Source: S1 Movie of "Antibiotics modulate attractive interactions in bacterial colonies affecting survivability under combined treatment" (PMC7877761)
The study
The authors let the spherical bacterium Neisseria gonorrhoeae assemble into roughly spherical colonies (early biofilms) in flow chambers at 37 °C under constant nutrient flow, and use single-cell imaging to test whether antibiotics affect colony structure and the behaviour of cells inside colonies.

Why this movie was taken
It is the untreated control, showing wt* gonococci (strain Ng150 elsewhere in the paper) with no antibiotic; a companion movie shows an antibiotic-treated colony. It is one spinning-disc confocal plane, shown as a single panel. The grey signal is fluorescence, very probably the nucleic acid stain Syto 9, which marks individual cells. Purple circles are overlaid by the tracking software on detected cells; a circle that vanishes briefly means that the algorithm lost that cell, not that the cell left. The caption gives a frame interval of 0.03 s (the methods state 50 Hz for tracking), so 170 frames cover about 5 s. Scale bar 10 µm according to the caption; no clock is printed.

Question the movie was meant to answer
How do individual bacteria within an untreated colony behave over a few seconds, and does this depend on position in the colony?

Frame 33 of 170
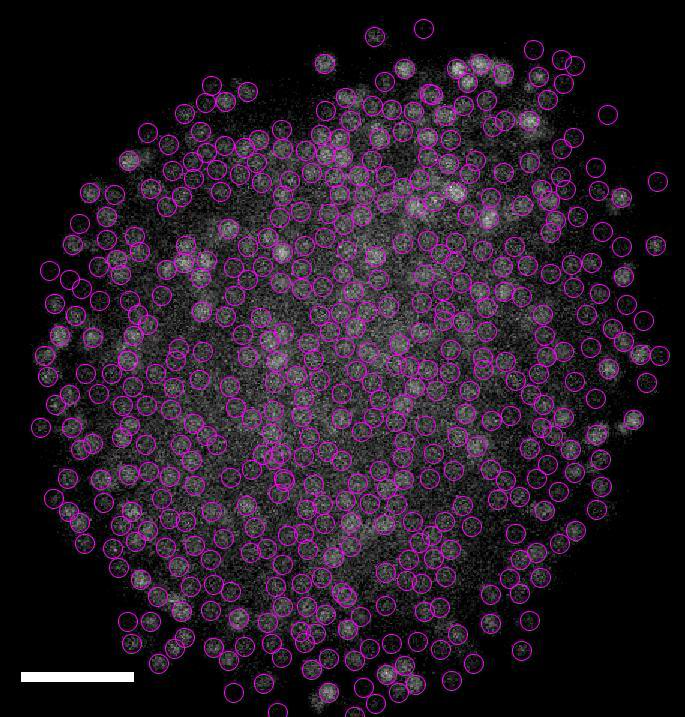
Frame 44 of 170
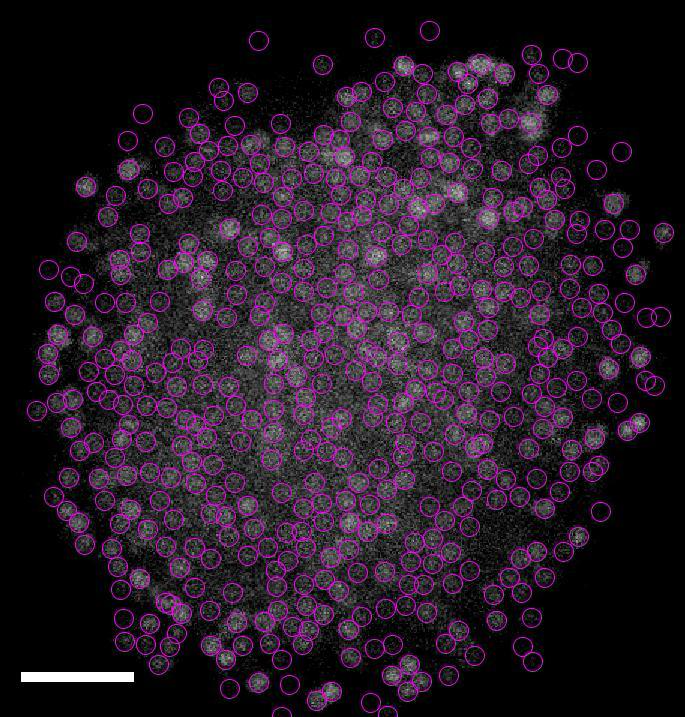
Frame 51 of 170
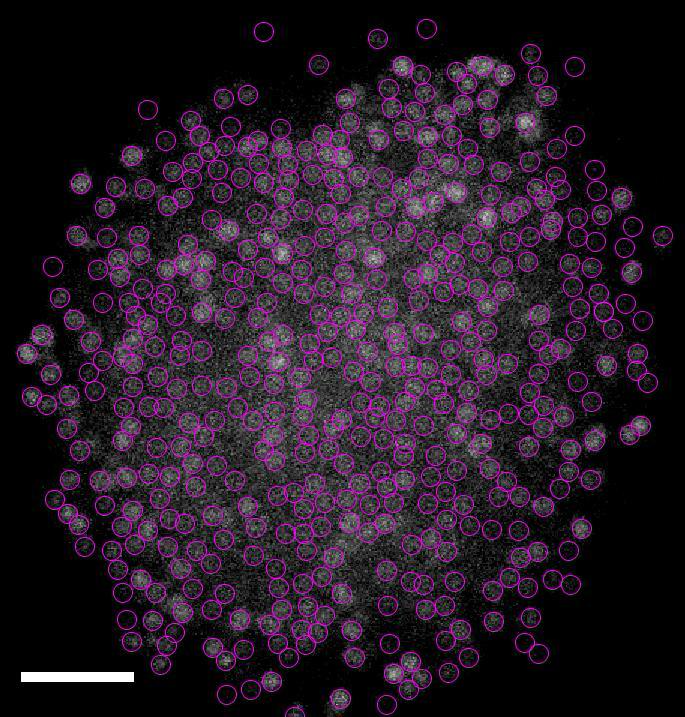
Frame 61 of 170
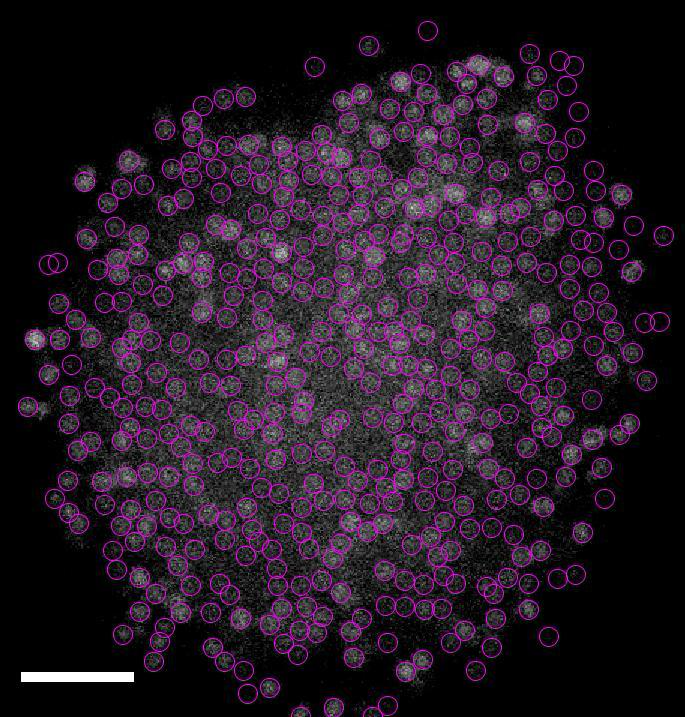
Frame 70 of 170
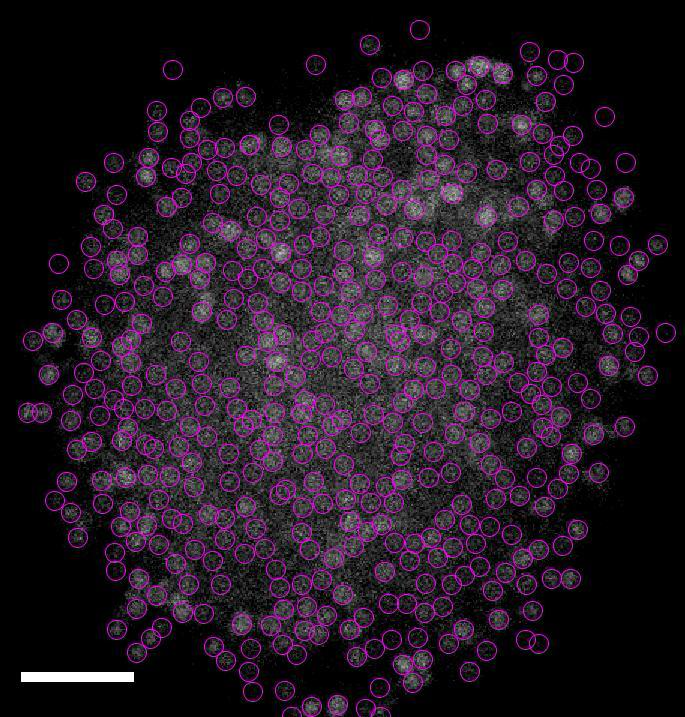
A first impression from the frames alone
A rim pair holds, then jumps outward faster than known pilus retraction. Seen: the pair stays put for about 0.1 s, then its cells move about 1.4 and 1.8 µm outward in about 0.12 s, keeping their spacing while the adjacent cell barely moves. Established: steady gonococcal pilus retraction runs at about 1-2 µm/s. The move is also larger than free diffusion of a pair typically gives in that time. Inference: stored tension was released when a bond broke, or another taut tether pulled the pair into slack. If acquisition was really 50 Hz the speed would be higher still.

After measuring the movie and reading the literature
A rim cell pair swings out, half returns
In one event in one movie, two adjoining bacteria at the edge of a colony moved about one cell width outward in an eighth of a second and one of them came back; the cause was not tested, and the scale printed in the caption makes the move look about twice as large as it probably was.

The cause of this event could not be tested: pili are unlabelled, and no retraction-deficient or flow-off movie exists. What is seen is one event, two cells, in one untreated movie.

At the left rim a close pair (A above, B below) sat against a third cell, C. From frame 47 to 51 the pair's centre moved 18.9 pixels outward while C stayed within about 3 pixels. The raw signal shows continuous motion of the same cells, and the rim as a whole did not shift. In 107 other four-frame windows the pair never moved more than 11.8 pixels.

Two things change its meaning. First, the scale: Figure 3A is frame 140 of the companion movie with the same bar, labelled 5 µm there and 10 µm in the movie caption. Cell spacing and tracking diameter favour 5-6 µm here too. The move becomes 0.8-1.0 µm at 7-8.6 µm/s. Second, A returns to its start by frame 59; B does not, but turns about A and stays away from C.

The speed still exceeds gonococcal pilus retraction, 1-2 µm/s. The claim that it exceeds free diffusion depended on the caption scale: the probability is 0.04-0.007 rather than 2e-6, though that assumes a wholly free pair. Stored tension is not favoured: drag at this speed is below 0.1 pN, but damped recoil remains possible, as does local flow.

I infer that the B-C contact let go and the pair moved through tether slack. Several results count against this. The four steps share a direction. The pair's spacing later falls to 19 pixels. Only 2 of 20 usable rim jumps return near their start, one of them A itself. My tracking finds 22 jumps in 575 cell-seconds here and 32 in 314 in the azithromycin movie, but relative to each cell's own spread large jumps are rarer there (4% of 70 tracks against 10% of 105). At least one track is a swap and most jumps were not viewed. Outward direction (17 of 22) weakens to 12 of 17 independent events.

The paper reports edge motility, bond rupture and a tug-of-war, and simulations explain looser surface cells. What is left is one unreported example of a known kind. Decisive tests: raw tracks without overlay, a confirmed scale, stopped flow, and retraction-deficient colonies.

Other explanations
1. Recoil of stored pilus tension (first reader), about 20%. For: sudden onset, persistence 0.97-0.98, faster than 1-2 um/s retraction, outward; the paper's traps show rapid return after rupture (Fig 4). Against: drag at 7-8.6 um/s is only 0.06-0.08 pN, and by my estimate an undamped piconewton recoil would end within one frame; the motion lasts four frames without an initial spike. Recoil damped by other bonds is not excluded.
2. Pull by another pilus, about 12%. For: steady direction, B changes focus. Against: 3-4 times faster than known retraction. The return of A (roughly 2-4 um/s) is nearer to it.
3. Flow dragging a loosened pair, about 20%. For: 3 ml/h gives, by my estimate from an assumed 5 x 0.8 mm channel, some 23 um/s at 15 um height if flow ran during imaging. Against: no significant common direction among 22 jumps (Rayleigh p = 0.17) and no shared rim motion. That test is weak and registration removes rigid shifts; local flow is not excluded.
4. Cell replacement, track swap or drift, about 3%: against it, raw frames and still neighbours.

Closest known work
Nearest opened: PMC7877761 (source). Same: edge motility, pilus bond rupture with rapid return in a trap, tug-of-war. Left as new: only one filmed out-and-back excursion of a rim pair, with its corrected size and speed.
PMC8132470 (opened, passages): model in which surface cells have fewer active pili, shorter pilus lifetimes and more motility; no such excursion in the passages read.
PMC4263163 (opened, passages): P. aeruginosa slingshots, said to be 20 times faster than pulls; crawling rods on a surface.
Abstracts only: PMC3691265 (retraction at 2 and 1 um/s), PMC4625442 (pilus rupture forces), PMC9847958 (colony polarization).

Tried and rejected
A first circle detector had poor recall and was replaced. Green-signal centroids jitter under the overlay. g(r) has a double peak (about 17 and 20-25 px), only a rough scale check. Of the 22 jumps, only the pair (2 tracks), the bottom cluster and track 1046 were viewed as images: track 1046 is a circle hopping between two overlapping cells; the bottom cluster moves, but cells enter and leave, so identities are uncertain. The other jumps, and all 32 in S2, were not checked by eye. Linking is capped at 9.5 px per frame, so faster jumps would be missed. Rates are rough.

